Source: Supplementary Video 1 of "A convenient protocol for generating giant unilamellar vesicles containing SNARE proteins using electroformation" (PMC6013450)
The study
The authors work on a cell-free system for putting neuronal SNARE proteins (rat sequences made in E. coli) into giant unilamellar vesicles (GUVs, diameter above 1 µm). Small vesicles carrying a plasma-membrane SNARE complex are dried onto platinum wires (0.5 mm diameter) in a home-built PTFE chamber, which is filled with 200 mM sucrose and exposed to an alternating electric field.

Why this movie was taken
To monitor the wire directly in the chamber during the electric-field treatment. The membranes (DOPC, DOPE, DOPS, cholesterol) contain the lipophilic dye DiO, so brightness reports labelled membrane, not protein. Single greyscale panel, low-magnification epifluorescence. Top right: time (hours:minutes, from 00:00 to 01:29) and field frequency. The protocol uses a 2.2 V peak-to-peak sine wave, 10 Hz for 1 h, then 2–4 Hz for 30 min; the label reads 10 Hz at the start and 4 Hz at the end. Playback is 300× real time. Scale bar (top left) 100 µm.

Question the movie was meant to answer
What happens to the labelled membrane on and around the wire during the treatment, and does it differ between the two field frequencies?

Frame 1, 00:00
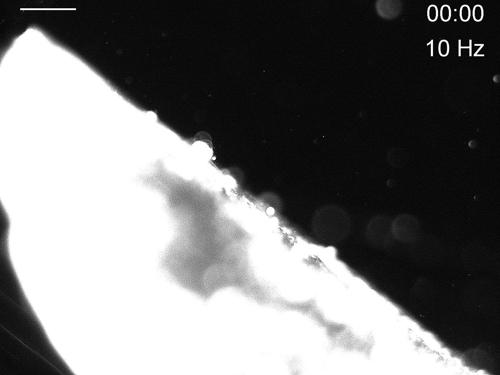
The system is a stack of lipid membranes, built from small vesicles carrying the neuronal SNARE complex, dried onto a platinum wire and now rehydrating in 200 mM sucrose. Water enters between the bilayers and pushes them apart. In other electroformation work, an alternating field is thought to assist this by driving electro-osmotic flow and mechanically agitating the film, so that bilayers lift off, bulge, fuse with neighbours and close into giant vesicles. A slower field of a few hertz is commonly used afterwards to help them detach. The movie tests whether this film follows that course, and whether 10 Hz and 4 Hz act differently. DiO follows the lipid only, so it cannot show whether SNARE proteins survive or insert.

At the start, most of the membrane is still held on the wire, as a deposit so rich in DiO that it saturates the camera and hides any layering. The coat is uneven: dimmer patches probably carry less lipid, and the edge is ragged. A few rounded domes and a small bright sphere already sit on that edge, and faint, defocused round bodies lie in the sucrose. These are probably vesicles or lipid swollen during filling, before the field had time to act, so they are the baseline for judging later growth.

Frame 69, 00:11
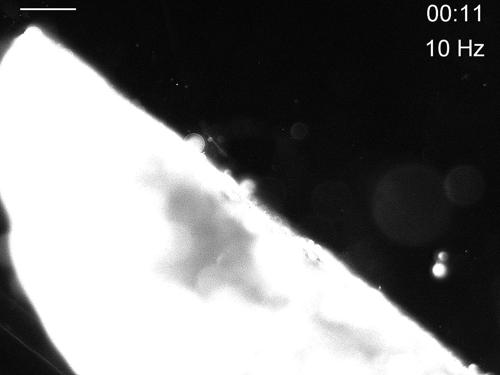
The film is hydrating but has hardly begun to bud, and the clearest exchange so far is lipid arriving from the sucrose, not leaving the wire. In the first minutes, beaded lipid threads led by rounded bodies are swept toward the tip and then in toward the coat. They are probably membrane tubes strung with vesicles and drawn out by flow; convection or filling currents could do this as well as the field, and their origin is out of view. By about 00:09 a dense lipid sphere lands beside a thin-rimmed vesicle about 40 µm across and joins a bright dome there, while a thread remnant settles along the edge and the rest of the arc fades out of focus.

Until then that vesicle grows little, and its faint interior suggests one or few bilayers around sucrose. A small bright sphere and a blurred dome already on the edge slide some tens of micrometres toward the tip in the first two minutes; the sphere is lost against the coat, but the dome stays. The ragged margin becomes smoother with a fine fuzzy fringe, and bright lipid closes part of the dim channel, consistent with hydrated membrane swelling or spreading.

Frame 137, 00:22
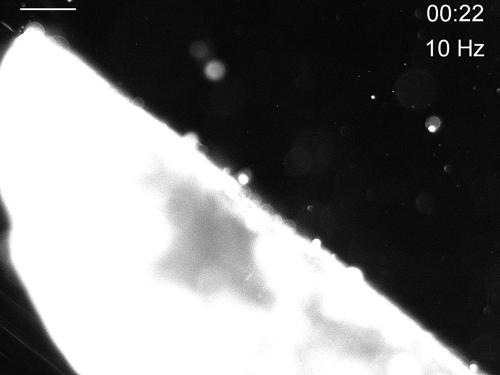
The film is now budding: hydrated bilayers are bulging off the wire as rounded domes, still at 10 Hz. Far from the tip, one swelling grows from a slight bump to a dome roughly 30 µm across while creeping about 55 µm toward the tip, so it is already mobile on the film. Smaller thin-rimmed blisters appear along the fringe and at the wire's tip, as expected if water and field-driven agitation inflate separated bilayers. Growth remains patchy, and without a no-field control, hydration alone could contribute.

The dense body that has sat on the edge since the start lifts about 10 µm, with a dark gap beneath it by about 00:17, and settles back by 00:22. It is probably still held by a tether or by adhesion. The 40 µm vesicle is no longer distinct in the bright dome where lipid docked; it may have merged or collapsed.

Offshore, a bright pair proves to be two thin-walled vesicles, each carrying a dense lipid lump and linked by a thread, probably a membrane tether. The pair drifts several hundred micrometres past the wire, so flow carries lipid through the field, and floating vesicles do not prove local release.

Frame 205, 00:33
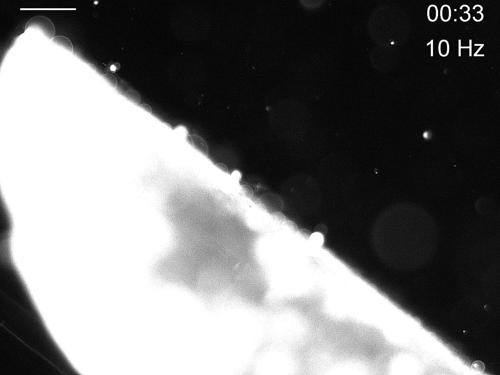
Outgrowth is now spreading along the film, still at 10 Hz. Thin-walled vesicles enlarge at the wire's tip, where two grow from faint blisters to roughly 35 and 55 µm, and similar ones inflate among the buds farther along. Their dim interiors suggest few bilayers enclosing sucrose, as expected if water swells membrane while neighbouring vesicles fuse, though no fusion is resolved here.

Lipid near the wire moves in both directions. The dense dome far from the tip slides about 90 µm tipward, fastest between about 00:26 and 00:30, and stops at a small stationary bright bud; only one bright body is then clear, so they merged or overlap. From about 00:24 another dense body comes round the tip and travels the opposite way, roughly 160 µm along the film at 0.3 µm/s, while specks farther out drift tipward. Opposing motion at different distances suggests a recirculating flow near the wire, which field-driven flow or convection could produce; membrane tension could also pull bodies held by the film.

On the wire's face, bright lipid rounds into lobes and part of the dim channel reopens, so its earlier closure was not lasting. There is still no clear detachment of the new vesicles.

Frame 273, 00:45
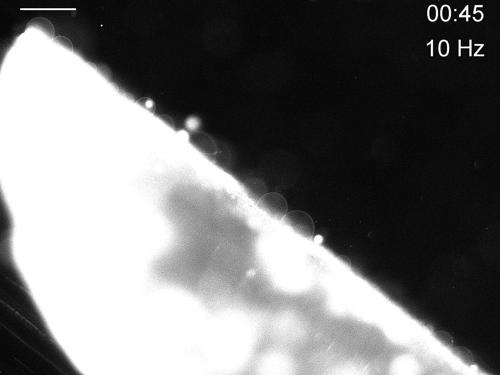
The film now makes larger vesicles and releases one body, still at 10 Hz. Midway along the edge, one blister swells steadily to about 50 µm. Beside it, a row of small blisters gives way to a single vesicle nearly 60 µm across, beginning between about 00:39 and 00:41. So quick a replacement points to neighbours coalescing rather than slow water entry alone, though no fusion pore is resolved. The adjacent dense dome narrows to a small sphere, so its lipid may have spread into the film or the new vesicle.

The dense body that lifted and resettled earlier now shows a thin rim around its lump, lifts clear by about 00:40 and drifts about 100 µm toward the tip. It was on the edge from the start, so this is the release of old lipid rather than of a vesicle grown by the field, and it does not require 4 Hz. The other dense body slides away from the tip until about 00:38, then stops against the film, so a single uniform flow cannot explain both movements. The two sharp tip vesicles have nearly stopped growing, but a larger, defocused one beside them becomes steadily more distinct, so membrane supply there is not exhausted.

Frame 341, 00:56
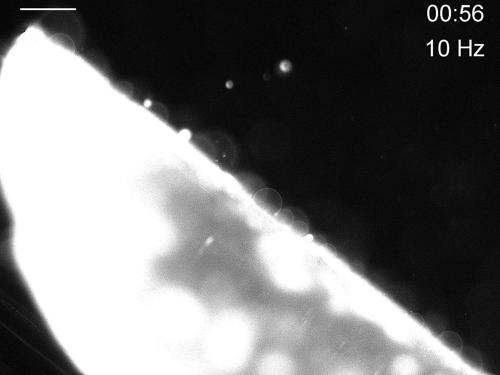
The film now loses vesicles as well as growing them, all still at 10 Hz. The body released earlier drifts along the edge and leaves view level with the tip by about 00:55, after some 400 µm of travel, which makes a lasting tether unlikely. The nearly 60 µm vesicle fades after 00:46 and is gone by about 00:50, with smaller vesicles in its place. A neighbour that had swelled to about 45 µm loses its sharp rim within about 20 s at 00:50, leaving a broader blurred outline, so it may have merged with a vesicle at another depth, ruptured or detached. Two small tip vesicles also disappear after 00:54, beside the larger one already present. Others keep swelling along the edge and at its far end, so the film still supplies lipid.

Two bright bodies travel toward the tip at roughly 1.7 and 2.6 µm/s, the one farther from the wire faster, whereas the released body near the edge makes only about 0.4 µm/s. This gradient suggests flow slowed by drag at the wire, though depth may differ. Such flow could help pull vesicles off, but these travellers arrived from outside the view and are not evidence of local release.

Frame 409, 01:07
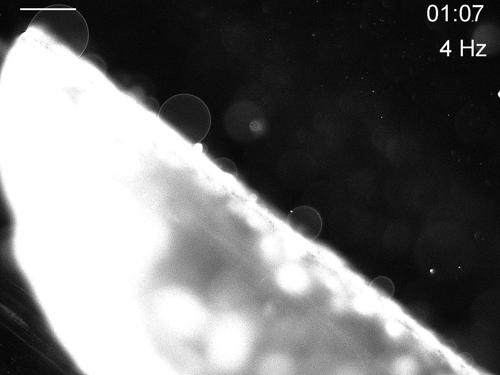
The film lets go of much of its vesicle fringe as soon as the field drops to 4 Hz, which the label shows at 00:59. Far from the tip, blisters that had kept their places for over ten minutes start to shift, sharpen and vanish within about half a minute of the change, some sliding tipward and others away. Over the next five minutes this stretch loses roughly two thirds of its outgrowth signal, while the glow from defocused lipid offshore nearly doubles and more specks appear. Loss at the edge and gain in the sucrose together point to release, although most single departures are not resolved. The clearest is a vesicle about 70 µm across that rises off the edge, floats free by 01:02 and moves some 40 µm farther out by 01:07.

Growth also continues. The tip vesicle goes from about 85 to nearly 110 µm in the first minutes at 4 Hz, then holds. Two overlapping vesicles farther along give way to one about 90 µm across, probably by merging. On the wire's face, a large lobe divides.

So abrupt a start fits the field change better than gradual hydration. Lower frequency is used elsewhere to promote fusion and detachment (PMC8622294), but one wire cannot exclude another disturbance at that moment.

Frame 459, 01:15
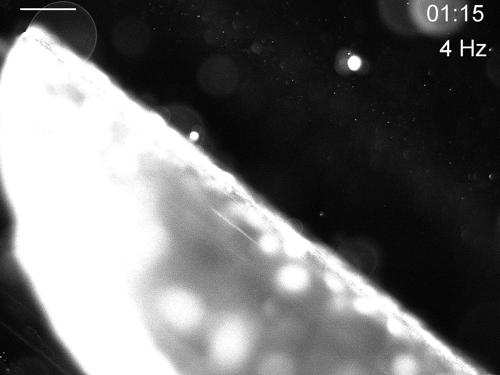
Release and merging both continue along a much barer film at 4 Hz. The thin-walled vesicle that left around 01:02 drifts another 90 µm or so, toward the tip and farther from the wire, supporting true detachment. A second faint vesicle, beside the edge at 01:09, follows it outward. The bright bud at the base of the 90 µm vesicle becomes a distinct sphere by 01:13, lifts about 10 µm and slides some 20 µm tipward by 01:15, though a thin tether could remain.

The tip vesicle enlarges suddenly at 01:09, from about 105 to 120 µm within about 20 s, its rim blurring and then refocusing at the larger size. That is too quick for the slow swelling seen before and suggests that it absorbed a defocused neighbour. The 90 µm vesicle blurs in place, so it probably moved in depth rather than burst. The 60 µm one farther along fades by about 01:13, its fate unresolved. One blister slides away from the tip until about 01:10, so motion along the film is not uniformly tipward.

A dense lump and a membrane thread crossing the wire's face both travel tipward at about 2 µm/s, probably in one flow. The lump entered from outside. Dim patches spread near the tip, suggesting lipid thinning, while large lobes barely change.

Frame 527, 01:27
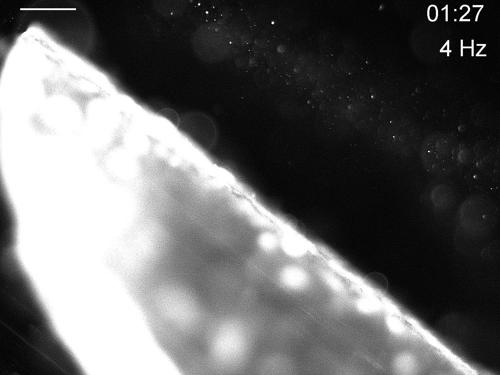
The film ends the 4 Hz phase still exchanging large vesicles with the sucrose, but most lipid remains on the wire, so release is partial. Around 01:18 two of the largest vesicles yet, about 80 and 100–115 µm across, come into focus on the edge in the mid-stretch and are gone by about 01:20. Starting blurred and sharpening at nearly full size, they probably rolled or slid round the wire from another depth; whether they then left is not resolved. The tip vesicle makes a second sudden step at about 01:20, to roughly 130 µm, just after a large defocused body drifts across it. Merging is likely, though not with which partner; afterwards it blurs.

The first detached vesicle drifts about 55 µm farther, outward and tipward, slowing after about 01:20, so any outward push is weak or local. The lifted bright sphere moves back toward the film and is gone by about 01:18, so its lift did not establish release. The blurred vesicle beside it is replaced or displaced within seconds at 01:24, so the original 90 µm vesicle can no longer be followed with confidence.

A band of small vesicles and bright specks builds up offshore, roughly parallel to the wire and probably gathered by flow. Near the tip, the coat opens into dim gaps between rounded lobes: lipid is redistributing or thinning.

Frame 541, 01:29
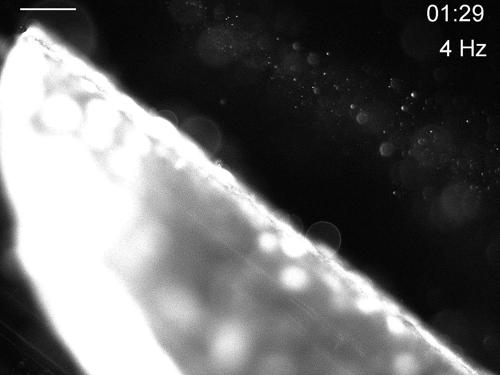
The film is still moving membrane at the end of the 4 Hz phase, but mainly by shifting existing vesicles, with no clear new release. A thin-walled vesicle about 60 µm across comes into view midway along the edge around 01:28. It is blurred at first, then sharp at nearly the same size, so it probably came round the wire from another depth rather than inflating there. It then slides about 25 µm away from the tip while the smaller blister beyond it fades, probably shifting in depth too.

Offshore, small vesicles and specks travel the opposite way, tipward at about 1 µm/s, while the detached thin-walled vesicle barely moves. Flow therefore probably varies with depth and distance from the wire.

The tip vesicle and a blurred one about 75 µm across farther along stay on the film, and the lobes hardly change. Overall, growth and some release occurred at 10 Hz, and the fringe of vesicles loosened abruptly at the switch to 4 Hz. That timing favours a field effect, but most lipid stayed on the wire, and a single run in one frequency order cannot settle it.

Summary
Dried bilayers carrying SNARE complexes rehydrate on the platinum wire. Water separates them, and the alternating field probably helps them bulge and close around sucrose. DiO shows a dense, uneven lipid coat at 00:00, with a few domes and free bodies already present. Beaded lipid threads drift in during the first minutes and some lipid docks on the wire; small buds and blisters appear by 00:22. Thin-walled vesicles reach 40–60 µm between 00:33 and 00:45, one of them probably by coalescence. A dense body present from the start lifts off for good at about 00:40 and leaves view level with the tip by 00:55. At the switch to 4 Hz (00:59) the vesicle fringe loosens within about half a minute and much of it is lost by 01:05, while lipid builds up offshore; one thin-walled vesicle is clearly free by 01:02. The tip vesicle nears 110 µm soon after the switch, then enlarges in sudden steps at 01:09 and 01:20 to roughly 130 µm. On the wire's face, the coat opens into dim areas between bright lobes. By 01:29 small vesicles crowd offshore, but much lipid and the tip vesicle remain on the wire.

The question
The movie answers the first part largely and the second in part. During treatment, labelled film swells into thin-walled vesicles that grow, slide, probably coalesce and sometimes leave; 00:00, 00:22 and 00:56 show this outgrowth at 10 Hz, where most blisters hold their places. At 4 Hz they become mobile and many leave the edge: far from the tip, about two thirds of the outgrowth signal goes within five minutes, defocused glow offshore nearly doubles, and countable specks offshore rise from about ten per frame before the switch to well over a hundred by 01:29. A few vesicles still enlarge, in jumps. The phases therefore differ, and the sharp onset at the switch favours the field change over slow hydration. Release began at 10 Hz and was incomplete at 4 Hz, flow carried some bodies in from outside, and there is one wire, one frequency order and no field-free control, so cause is supported but not proven.

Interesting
Vesicles enlarge in steps: neighbouring blisters gave way to one vesicle nearly 60 µm across from about 00:39 to 00:41, and the tip vesicle jumped in size within about 20 s at 01:09 and 01:20. This could be fusion that does not need SNARE pairing, since only a plasma-membrane complex is described. I am moderately sure of coalescence, but not of its mechanism. Faster imaging with two separately dyed films, with and without SNAREs, would test it.

The coat on the wire's face breaks into persistent bright lobes (00:56 to 01:29), continuing a dimming that began before the switch. Lipid may be draining into multilamellar reservoirs that supply thin vesicles, though bleaching or loss could also dim the coat. Confidence in opening is high, in reservoirs low. Confocal sectioning and photobleaching recovery would show whether lobes connect to vesicles.

Bodies travel both ways along the wire, and speed varies with distance from it. Field-driven flow, convection or membrane tension could move them and influence release. I am sure of the motion but not the driver. Tracer beads with the field switched on and off, and frequency order reversed, would separate these.

